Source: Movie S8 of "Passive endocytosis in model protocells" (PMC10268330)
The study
The authors make giant unilamellar vesicles from oleic acid/oleate, as cell-free models of primitive cells without protein transporters. They change vesicle volume (hyperosmotic shock, which draws water out) and membrane area (added oleate micelles), and examine vesicle shape and solute transport, in experiments and simulations.

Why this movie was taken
It is one of six movies (S3–S8) with the same caption, filming vesicles when both stimuli are delivered together, for comparison with simulated shapes. Vesicles contain the water-soluble, membrane-impermeable dye HPTS (1 mM; green), so green marks the vesicle's aqueous contents; no membrane label is mentioned. They were diluted 1:9 into dye-free buffer (50 mM Na-bicine, pH 8.45, 200 mM glucose) and settled on the chamber bottom. Then 2 µL of 500 mM Na-bicine plus 25 mM oleate micelles was pipetted into the 150 µL well, near the vesicles. Single-panel epifluorescence, described as real time; frame interval and moment of addition are not stated. Field 111 × 111 µm unless otherwise indicated; no scale bar or clock is visible in the first and last frames.

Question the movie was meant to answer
Do the vesicles change shape or internal appearance after combined micelle addition and osmotic shock, and if so how, how fast, and does this differ between vesicles?

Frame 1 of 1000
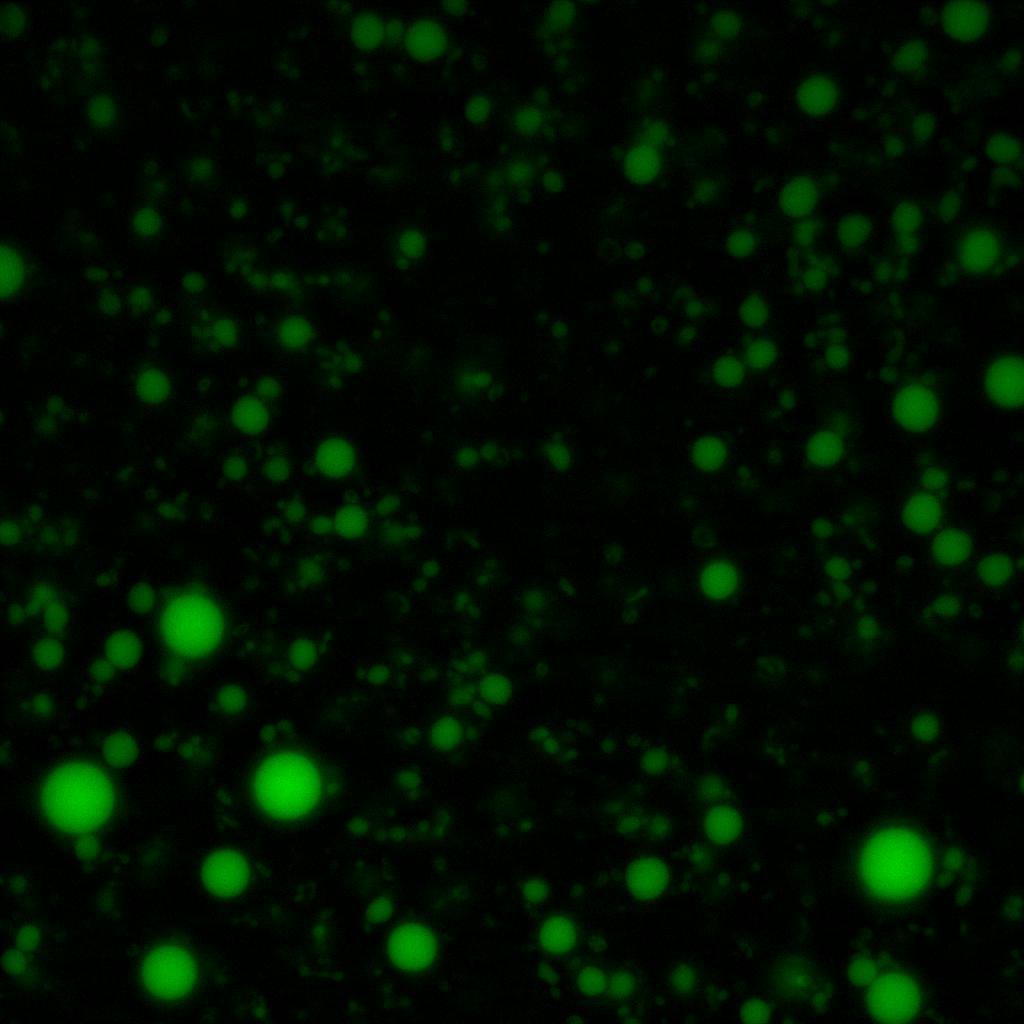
These giant vesicles are bare protocell models: an oleic acid/oleate bilayer encloses buffer and HPTS, with no proteins to pump or channel solutes. Such membranes are known to be dynamic. Near pH 8.5, protonated and ionized molecules coexist, lipids exchange with the surroundings and flip between leaflets quickly, and water crosses readily while HPTS stays trapped. Shape therefore depends on how much membrane covers how much volume. The experiment pushes both at once: concentrated bicine should draw water out, while oleate micelles should feed lipid into the membrane, leaving excess area that must fold, bud or tubulate.

At present the larger vesicles look close to osmotic balance and have little visible spare membrane. The biggest, about 7–8 µm across, have round outlines and evenly filled lumens, with no dye-free compartments or inward folds resolved. Dark surroundings show that HPTS remains largely inside. Large vesicles probably shine brighter because epifluorescence collects light through a deeper lumen, not because they hold more concentrated dye. The smallest vesicles are already mixed: some are oval, a few are thin bent tubules and a few show faint HPTS rings. They may have begun responding before the first frame, or they may have started with spare membrane; one image cannot tell which.

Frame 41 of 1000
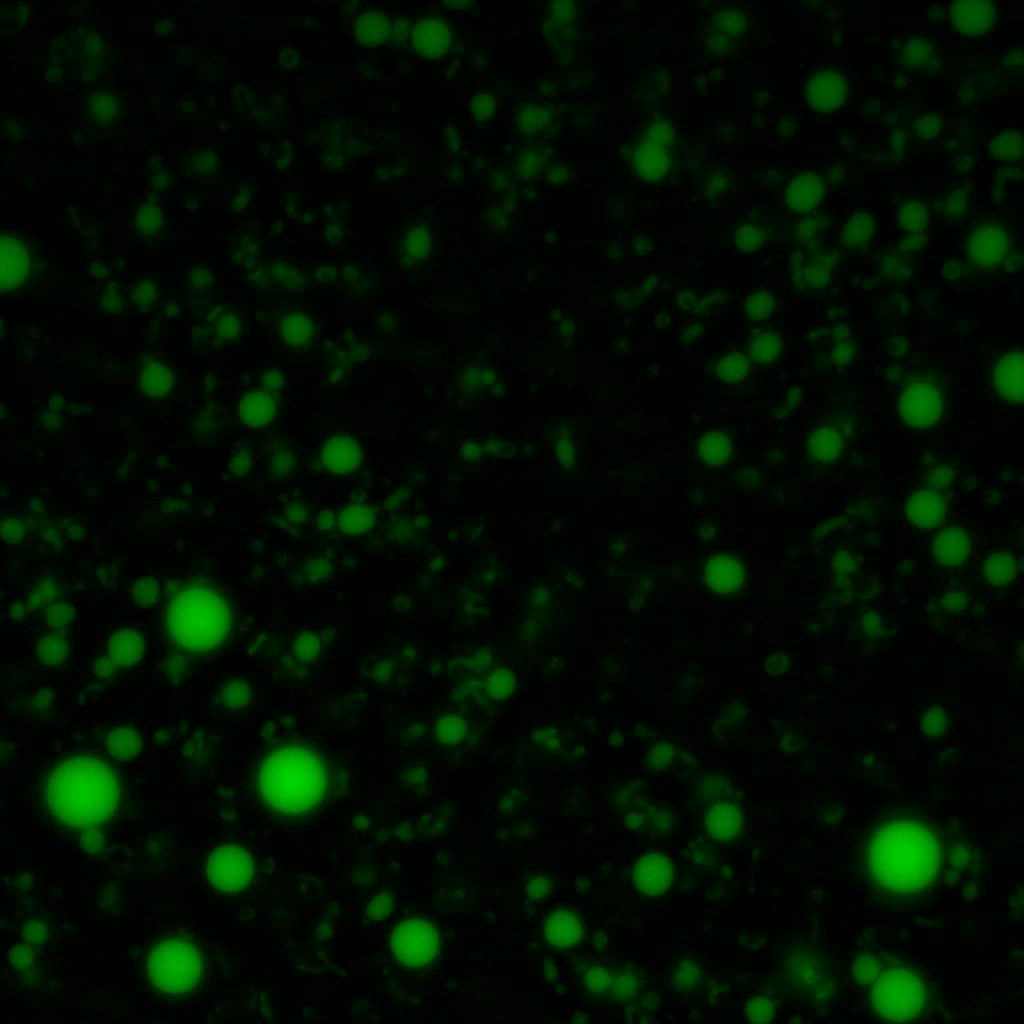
The smallest vesicles are changing shape because their membrane no longer matches their volume, while the largest hold theirs. Several compact small vesicles become oval or elongated, and more of the small vesicles show an HPTS rim around a dim centre. A few bent tubules and faint rings were already present at the start, and one bent tubule, a short way above the innermost lower-left giant, closes up into a ring during this interval. The rims suggest flattened, dimpled or inward-folded shapes, in which the membrane pushes dye aside; tumbling or a slight focus change could account for some of them.

This fits early arrival of the combined stimulus, and the whole population also drifts together by a little over half a micrometre, as if liquid were still moving after the pipetting. With more surface per volume, small vesicles should lose a given fraction of their water sooner, and added oleate would increase the excess membrane, though the two effects cannot be separated here. The largest vesicles keep nearly the same diameter, round outline and even HPTS fill, so they show no measurable shrinkage or folding yet. Surroundings stay dark, with no sign of wholesale dye release.

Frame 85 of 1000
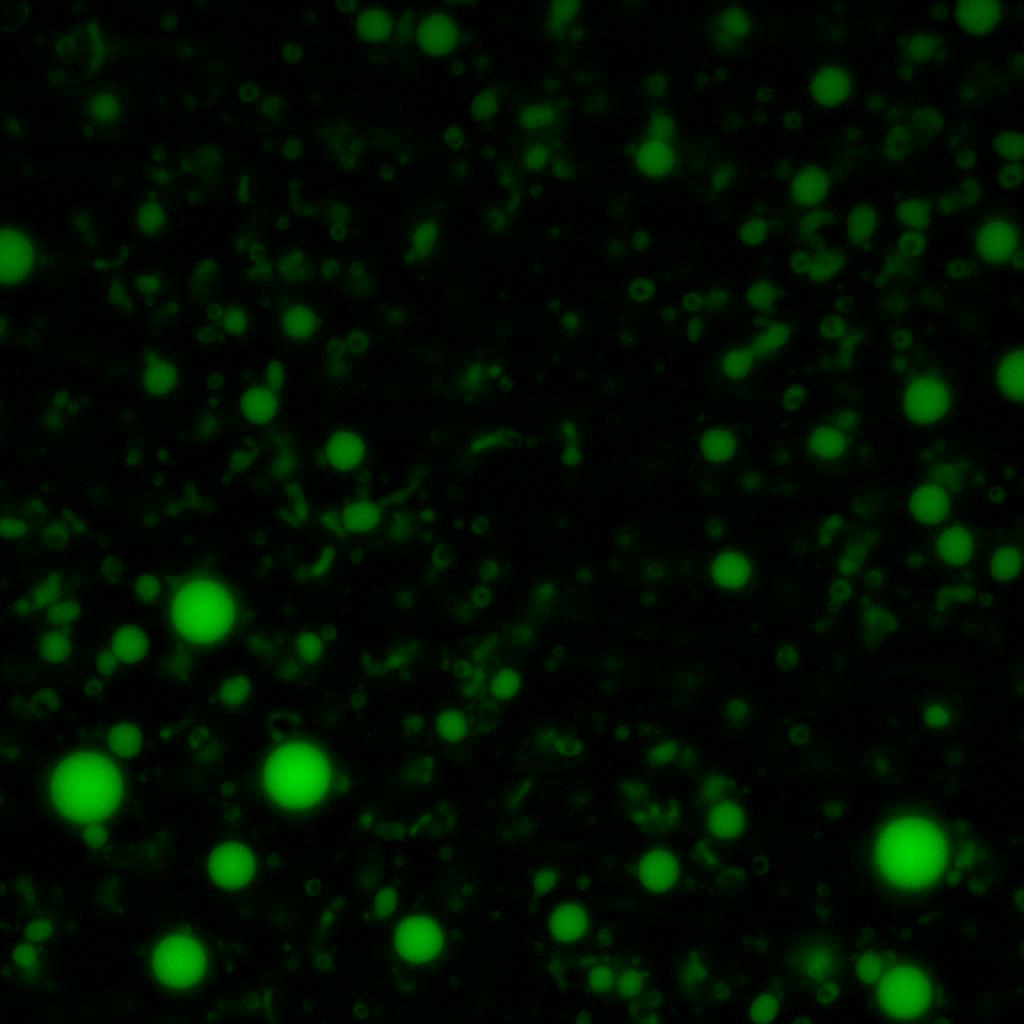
The shape response is deepening and moving up the size range: many small vesicles now probably fold inward, and vesicles a few micrometres across start to lose roundness. HPTS rims around dim centres are more numerous and sharper at about 2–3 µm, and they build up gradually among neighbours that stay in focus, so tumbling or focus alone is a weaker explanation. Beside one large vesicle, a faint patch resolves into an open C, as a cup (stomatocyte) would look from the side, though a bent tubule could look similar. In a cup, the dim centre would be dye-free outside buffer partly enclosed by the membrane; flattened biconcave discs remain possible for other rings.

Other small vesicles elongate into bent tubules, so the same treatment yields different shapes, probably reflecting differences in volume loss, lipid uptake and starting shape. Some intermediate vesicles become oval. The largest keep their diameter and even HPTS fill, consistent with slower fractional water loss.

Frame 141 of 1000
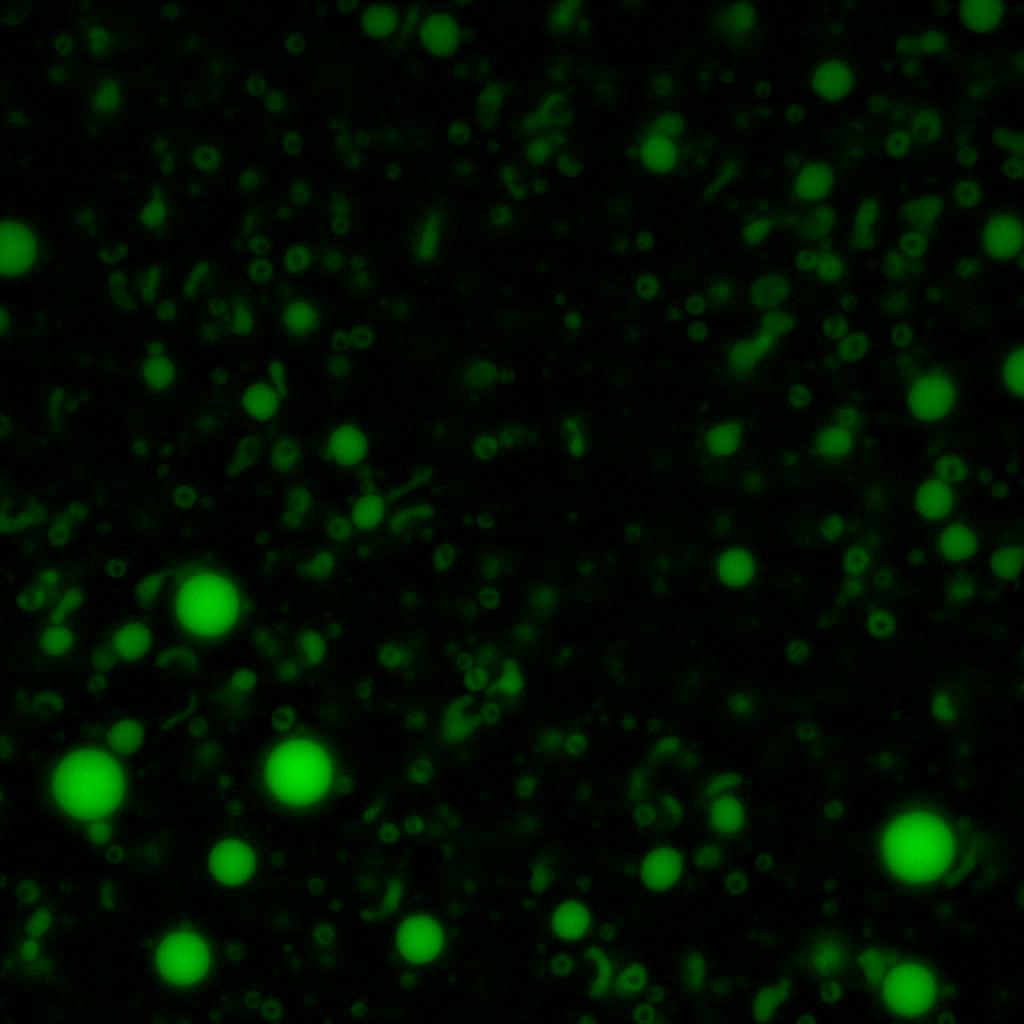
Inward folding now reaches vesicles about 3 µm across that were still evenly filled: their membrane area has outgrown the volume it must enclose. One such vesicle, roughly midway between the centre and the lower-left giants, has gone from a filled disc to a thick C with a dim notch, as a cup seen from the side would look. The C noted earlier beside a large vesicle now appears as a compact ring. Either its mouth has narrowed or it has turned to face us. Both fit a cup better than a bent tubule, but whether any cup has sealed, trapping outside buffer, cannot be told here.

Outcomes still diverge: of two similar, touching neighbours near the lower edge, one became a bent sausage and the other a ring. Another vesicle grew a tapered tail. Initial spare area, local lipid supply or area difference between leaflets may decide the route. The largest remain round, unshrunken and evenly filled, and the dark surroundings show no bulk HPTS release.

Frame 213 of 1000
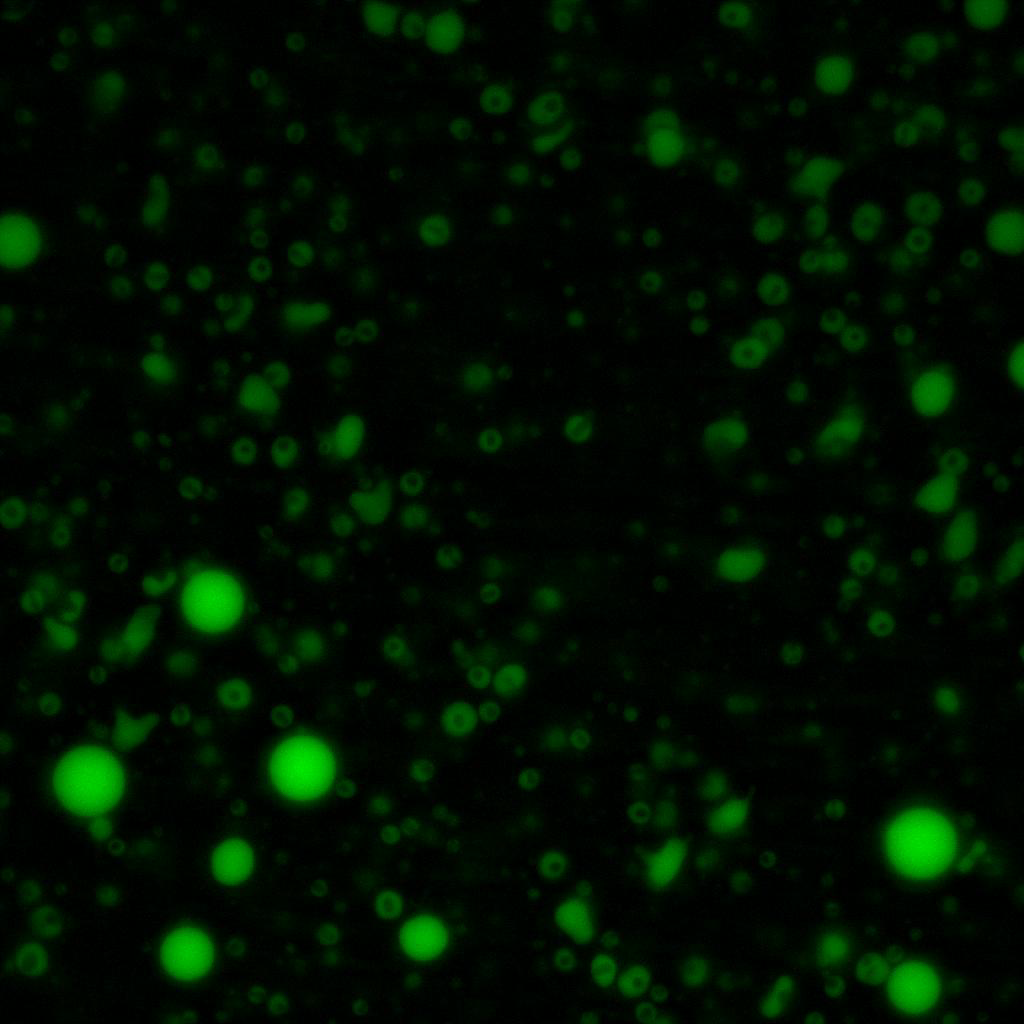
The shape change has climbed to vesicles about 4–5 µm across, round and evenly filled one interval ago. Several become ovals, teardrops or angular bodies, and the one beside the lower-left giant develops concave sides and pointed corners. Flattened and hollowed faces mean membrane area now exceeds what their volume needs. Most keep an evenly filled lumen, so this probably precedes inward folding.

Among smaller vesicles, elongated forms give way to rings. The thick C, the tailed vesicle and several rods now appear as rings, and the bent sausage near the lower edge is a compact oval with a dim interior, so the earlier divergence was partly transient. In phospholipid vesicles, extra outer-leaflet area favours elongation and less of it favours cavities (PMC4503622), so oleate may first enlarge the outer leaflet, then flip inward. Some rods may instead have been edge-on discs that turned over. Whether rings are sealed remains unclear.

The 7–8 µm giants stay round, but since the first frame they have brightened by about 8–13% while their diameter fell by no more than about 2%. A small water loss would concentrate HPTS this way but explains only part of the rise; a pH or focus change may explain the rest. Surroundings remain dark, with no bulk HPTS release.

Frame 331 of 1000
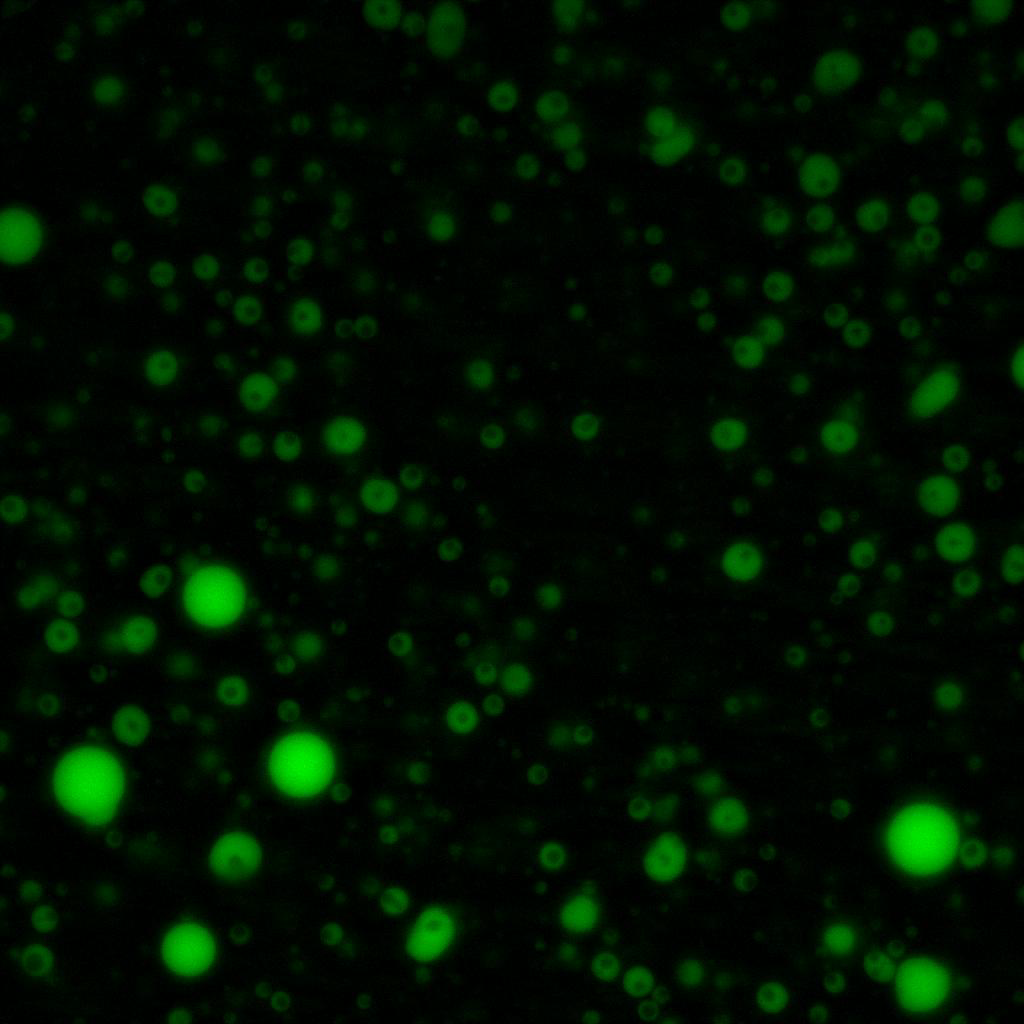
The vesicles about 4–5 µm across now complete a sequence: sphere, then pointed or angular body, then a rounded disc or cup. The concave vesicle beside the lower-left giant rounds up and gains a small dim centre. Two others, round at the last note, become pointed, then triangular, and now show a dim pocket, supporting the guess that angular shapes precede inward folding. Several end wider yet dimmer than when spherical, which fits thinning along the viewing axis rather than swelling.

Pointed, starfish-like shapes are known where the outer leaflet has excess area. Micelles probably load that leaflet first, and oleate flipping inward then removes the mismatch, leaving spare membrane to dimple. Most remaining rods have likewise become rings, though reorientation may contribute.

Other intermediate vesicles are only now elongating. The 7–8 µm giants remain bright and nearly constant in size; one has a bulge where a small neighbour sat, so overlap, adhesion or fusion cannot be separated. Surroundings remain dark, and sealing is unresolved.

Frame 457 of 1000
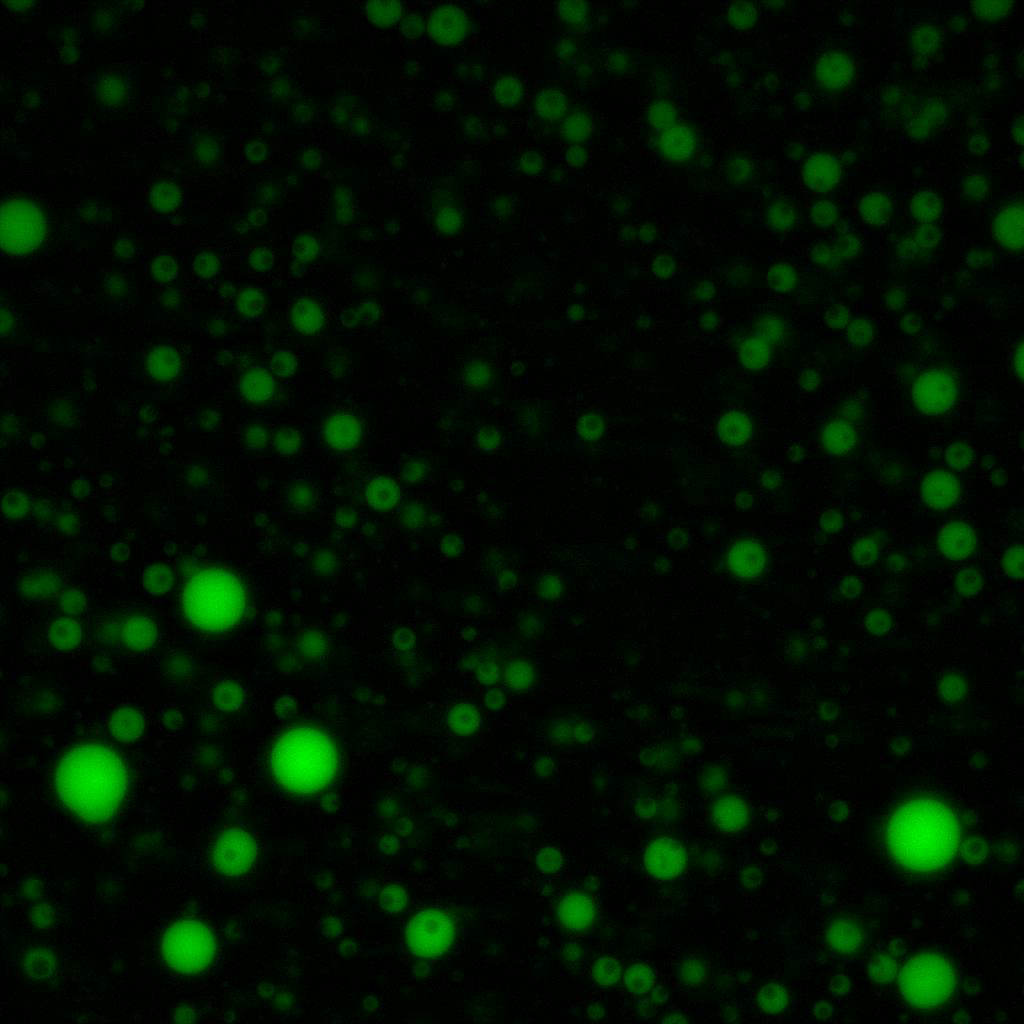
The vesicles about 4–6 µm across that had just begun elongating now follow the smaller ones, relaxing into round bodies, several with a dim centre. The long oval near the right edge shortens gradually and ends as a disc about 5 µm wide. Its final diameter is clearly less than its earlier length, so a disc turning from edge-on to face-on cannot alone explain the change. The slotted oval near the lower edge and one at the upper edge also round up around small dim centres. This supports elongation as a transient stage, probably ending as oleate redistributes between leaflets.

The response also reaches its largest vesicle yet, about 6.5 µm across, near the lower-right corner. It turns angular, then widens by about 10% while dimming by about 14%, as a flattening body would with its dye conserved, and is nearly round again by the end. No dim centre is resolved inside it, so its spare membrane must be hidden, out of focus or taken up in some other way. A vesicle of similar size below the lower-left giants stays round throughout.

The vesicle beside the lower-left giant becomes narrower as its off-centre notch becomes a small central spot. A shallow disc curling into a deeper cup would do this, although turning mouth-on or a smaller volume could contribute. The 7–8 µm giants stay filled and nearly constant in diameter, and dark surroundings still argue against bulk HPTS release.

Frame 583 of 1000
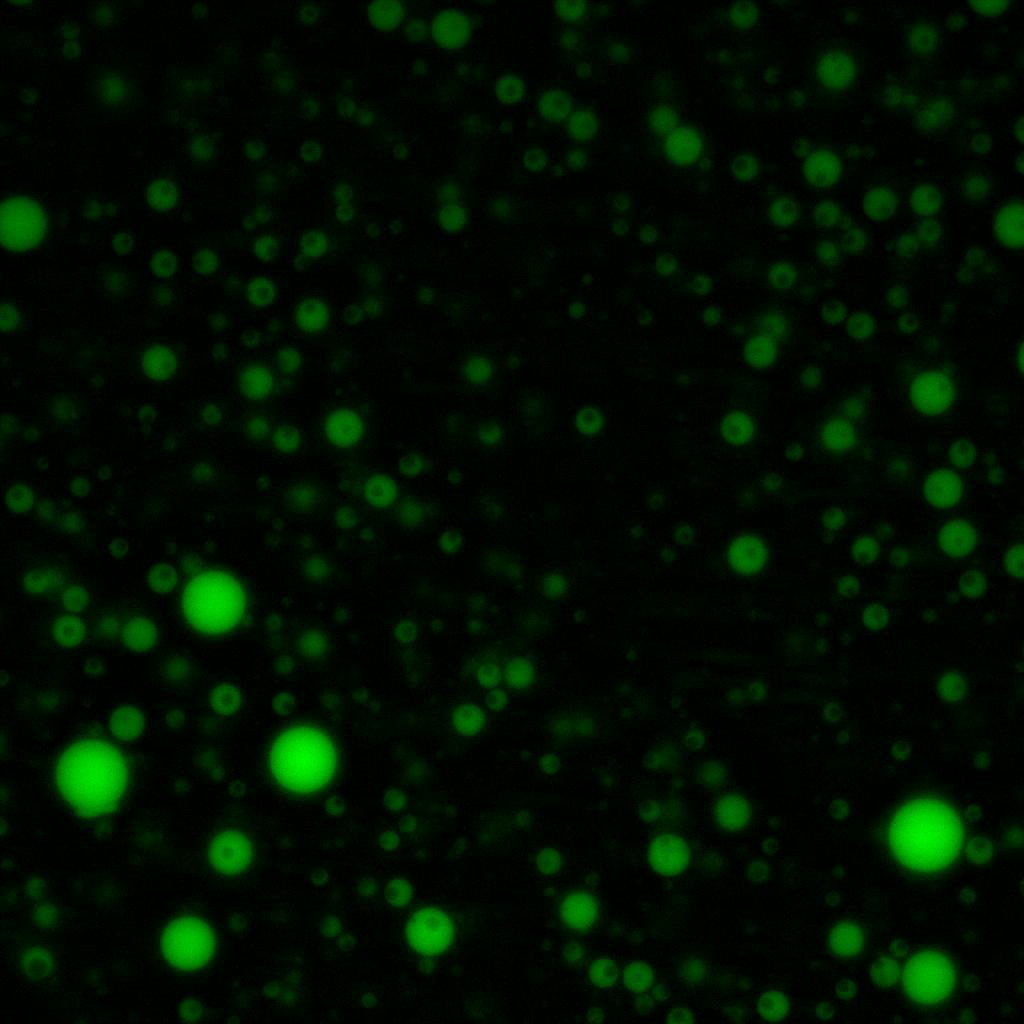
The vesicles have reached a near plateau: membrane area and enclosed volume no longer seem to be changing fast enough to drive new shapes. The 6.5 µm vesicle near the lower-right corner finishes rounding up, regaining its earlier width and brightness early in this interval. No new wave of angular or elongated bodies appears, and most small and intermediate vesicles stay round with the same diameters and dim centres. The stimulus has probably weakened by now, as micelles are absorbed and the small added volume mixes into the well.

The dim centres persist, and many now sit a little away from the middle of their vesicles. The spot in the body near the lower-left giants jitters but stays slightly to one side, about a fifth of the radius from the centre, and the largest ring near the lower edge carries its spot toward its upper rim. Tilting cups would do this, as would a sealed internal compartment held off-centre in the lumen.

The giants remain round and filled. One giant's basal bulge becomes a more distinct cap with a visible edge, making completed fusion less likely than overlap or adhesion. Surroundings still show no bulk HPTS release.

